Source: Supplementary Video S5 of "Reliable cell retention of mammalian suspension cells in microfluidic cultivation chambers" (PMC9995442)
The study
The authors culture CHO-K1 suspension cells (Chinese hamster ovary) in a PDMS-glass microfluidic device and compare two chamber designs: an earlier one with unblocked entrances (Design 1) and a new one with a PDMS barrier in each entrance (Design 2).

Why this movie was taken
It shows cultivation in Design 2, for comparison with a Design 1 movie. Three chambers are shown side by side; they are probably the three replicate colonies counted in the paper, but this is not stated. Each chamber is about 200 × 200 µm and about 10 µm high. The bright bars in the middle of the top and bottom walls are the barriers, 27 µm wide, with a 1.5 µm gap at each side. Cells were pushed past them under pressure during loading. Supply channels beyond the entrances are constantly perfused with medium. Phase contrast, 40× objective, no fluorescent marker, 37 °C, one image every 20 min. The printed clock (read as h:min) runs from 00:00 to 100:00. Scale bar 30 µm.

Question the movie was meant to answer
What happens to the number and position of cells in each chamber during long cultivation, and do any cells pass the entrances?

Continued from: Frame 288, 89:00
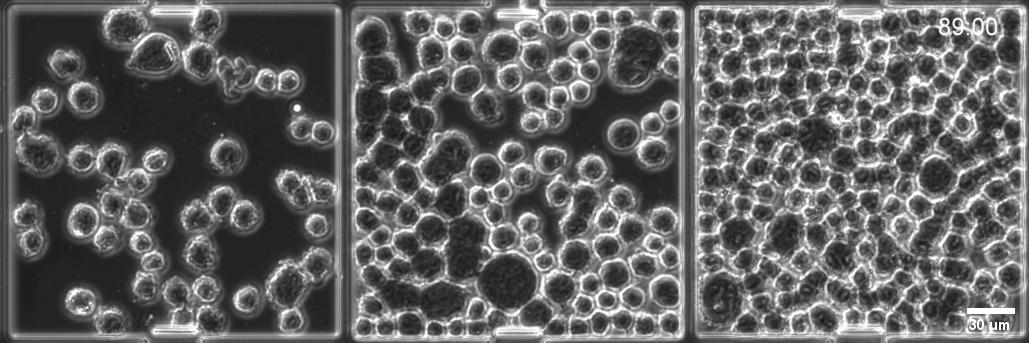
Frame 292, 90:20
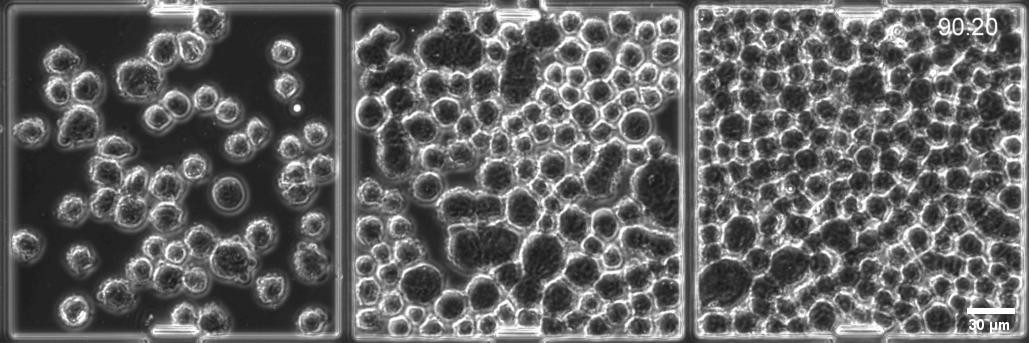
The middle colony is now filling its open space through division and spreading, with giant cells still taking part. The giant that was smooth at 89:00 is replaced by a cluster of medium-sized cells by 89:20, supporting mitosis; it could have produced two daughters or more. Normal-sized cells also divide: one stays smooth through 89:20 and gives way to an apparent small pair by 89:40. Another giant shows furrow-like lines at 89:20–90:00 without clear separation, so surface folds or closely pressed cells are as likely as cleavage. A further giant, flattened against the side wall, apparently moves along it, so great size does not prevent migration.

In the left chamber, the teardrop cell rounds up by 89:40, so its stretched shape was transient, and the crumpled cell leaves no obvious corpse, making overlap likelier than death. Counts are roughly 50, 115–120 and at least 200. Right-chamber cells remain packed around bright debris, yet none visibly passes.

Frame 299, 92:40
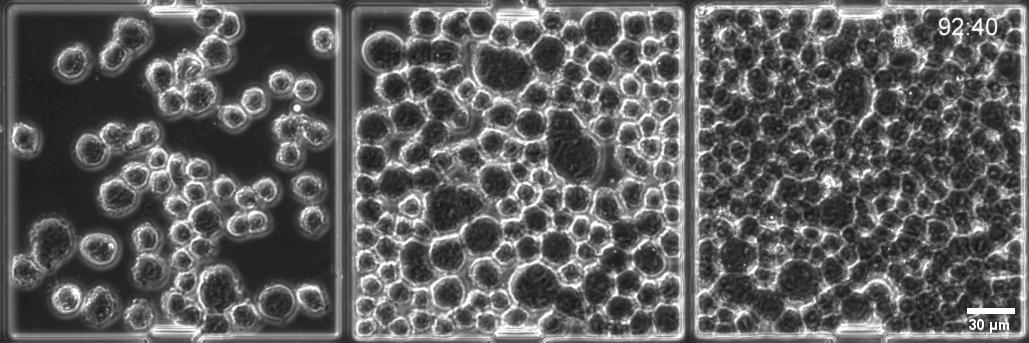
The left colony is still dividing freely. One large, isolated cell stays smooth and round through 90:40 and gives way to a small pair by 91:00. Two smooth neighbours at 91:20 are replaced by two small pairs by 92:00, and a third, beside the upper barrier, apparently divides by 92:40. One cell near the side wall becomes crumpled and ragged from 92:00, possibly dying or simply overlapping others.

The middle colony closes most of its remaining gaps. Its side-wall giant leaves the wall and ends up roughly 50 µm farther in, with a small gap behind it. Active migration, pushing by neighbours or both could move it.

In the right colony, the bright rims around cells have shrunk to about half of their 89:00 extent and borders become harder to trace. The middle colony keeps its rims, so this is local: the medium-filled spaces between cells are probably closing as growth packs them, though some overlap is possible. Counts are roughly 57, 130 and well over 200, the last not measurable. Even this crowding forces no visible passage.

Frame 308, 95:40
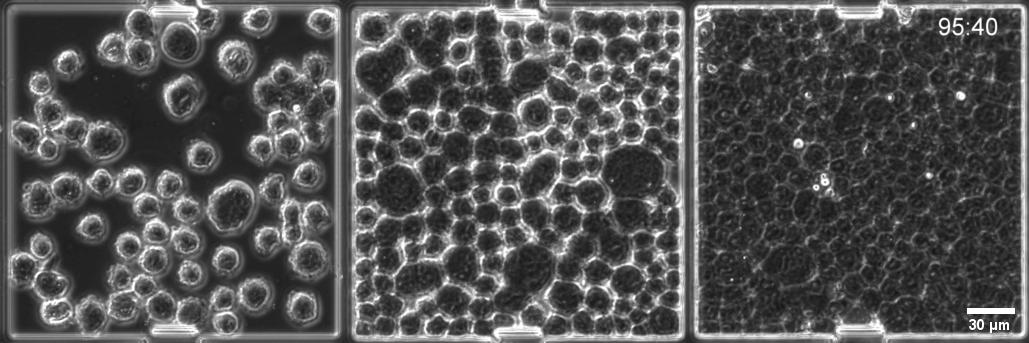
The right colony has closed almost every gap between its cells, forming a nearly continuous, polygonal sheet. Its bright rims keep fading steadily: some remain at 93:20, and only thin outlines are left by 95:40. Phase halos weaken when adjoining cells leave little medium between them, so this probably reflects tight packing and flattening rather than loss of cells. The middle chamber, in the same images, keeps its bright rims, so a change of focus or lighting is unlikely. The traceable mosaic suggests mostly a single layer with little overlap. Several small, bright spheres suggest scattered death, while most borders remain intact. Crowding could now limit growth, but single divisions cannot be followed here.

The left colony still has room: a cell near its upper side wall becomes a pair by 93:20, and one beside the upper barrier is large, smooth and round at 95:40, probably in mitosis. The middle chamber's giants continue moving between tightly packed neighbours. Counts are roughly 62, 140 and well over 200, the last unmeasurable. No cell visibly passes an entrance.

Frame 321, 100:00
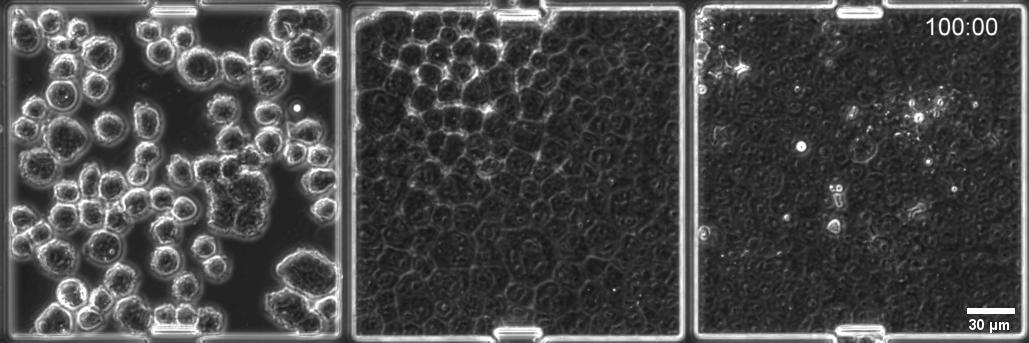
The middle colony is now reaching the packed state the right colony reached earlier. Its bright rims fade across the chamber from about 97:00 and are nearly gone by 100:00, except in a cluster near the upper wall, where they persist. There some medium probably still separates the cells, so the layer closes unevenly. Its giants are harder to distinguish, but that does not show that they divided.

In the right colony most borders vanish from 97:00, leaving small rings that are probably nuclei or other internal structures of tightly pressed cells. A patch of granular debris appears by 97:00 and builds up, indicating local death, perhaps from crowding or limited exchange.

The left colony, still with open space, reaches roughly 70 cells. From one founder, that is about six doublings at near 16 h, so sustained division explains its size without immigration. A large, lobed mass there may be a giant or overlapping cells.

No passage is visible, although the two packed colonies cannot be counted well enough to exclude isolated losses.

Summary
CHO-K1 suspension cells divide, wander and loosely touch inside chambers that medium can reach but that appear to hold whole cells. One, two and three founders survive loading; even the lobed one divides by 09:40. By 13:00 every chamber has seen a division, and by 56:00 the colonies number about 12, 24 and 42, a combined doubling time near 15 h. Nutrient exchange therefore probably keeps pace with demand. In an earlier chip, CHO-K1 cells likewise grew exponentially until the chamber was full (PMC8554123). Cycles are staggered; cells round up, cleave and become ruffled again, while death stays scattered. By 79:40 counts reach roughly 34, 66 and 110. The right colony, with most founders, nearly tiles its floor by 84:20; its bright rims fade from about 89:00 and it is a tightly pressed layer by 95:40. The middle colony follows by 100:00. The left colony, from one founder, reaches about 70 cells (six doublings near 16 h) with space left.

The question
The movie answers this partly, but strongly for the first 80 h or so. Cell number rises in every chamber, visible divisions explain the early gains, and cells spread from scattered positions (00:00, 56:00) to fill the middle and right chambers (100:00). I saw no cell pass an entrance, even when one lodged at a barrier edge for hours (60:20–72:00) or cells packed against both barriers (89:00). Only a shard of debris came in from an entrance (24:00). The left colony's growth fits division alone. However, 20 min sampling could miss a rapid crossing, and the packed colonies cannot be counted reliably after about 89:00, so isolated losses cannot be excluded. In the companion Design 1 movie the left colony covers about half its floor from 74:40 to 100:00 without further gain, which would fit losses through open entrances, but slower growth could do the same.

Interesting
First, giant cells up to about 35 µm wide arise, migrate and often divide (55:20, 56:40, 68:40, 74:20, 80:40). Two possible origins are visible: a fresh doublet that merges into one lobed outline (40:20), and a cell that rounds up and spreads again undivided (44:40–45:20) before becoming a giant. In other epithelial cells, a regressing bridge between daughters leaves a binucleate cell that can divide in two or multipolarly (PMC5355243). I am confident of the sizes and divisions, less of the origins, and not of ploidy. Fluorescent histone and membrane markers with lineage tracking would test this.

Second, mitosis varies: many cells round up and divide within about an hour, one stays round for at least 2 h before a bipolar division (73:00–75:20), and another stays round for about 3 h and splits into three (41:20); the two smallest products die, while the largest stays intact. Spindle-checkpoint delay and multipolar division are plausible; confidence is moderate. Tubulin, centrosome and histone reporters would show spindle geometry.

Third, packed colonies lose their bright borders while local debris builds up in the right one (95:40–100:00). Each colony fades at its own time, so this is not a focus change; lost phase halos probably reflect tight flattening. Whether cells also starve or stop cycling is uncertain. Membrane-labelled z-stacks, viability dyes, a cell-cycle reporter and varied perfusion would separate these.

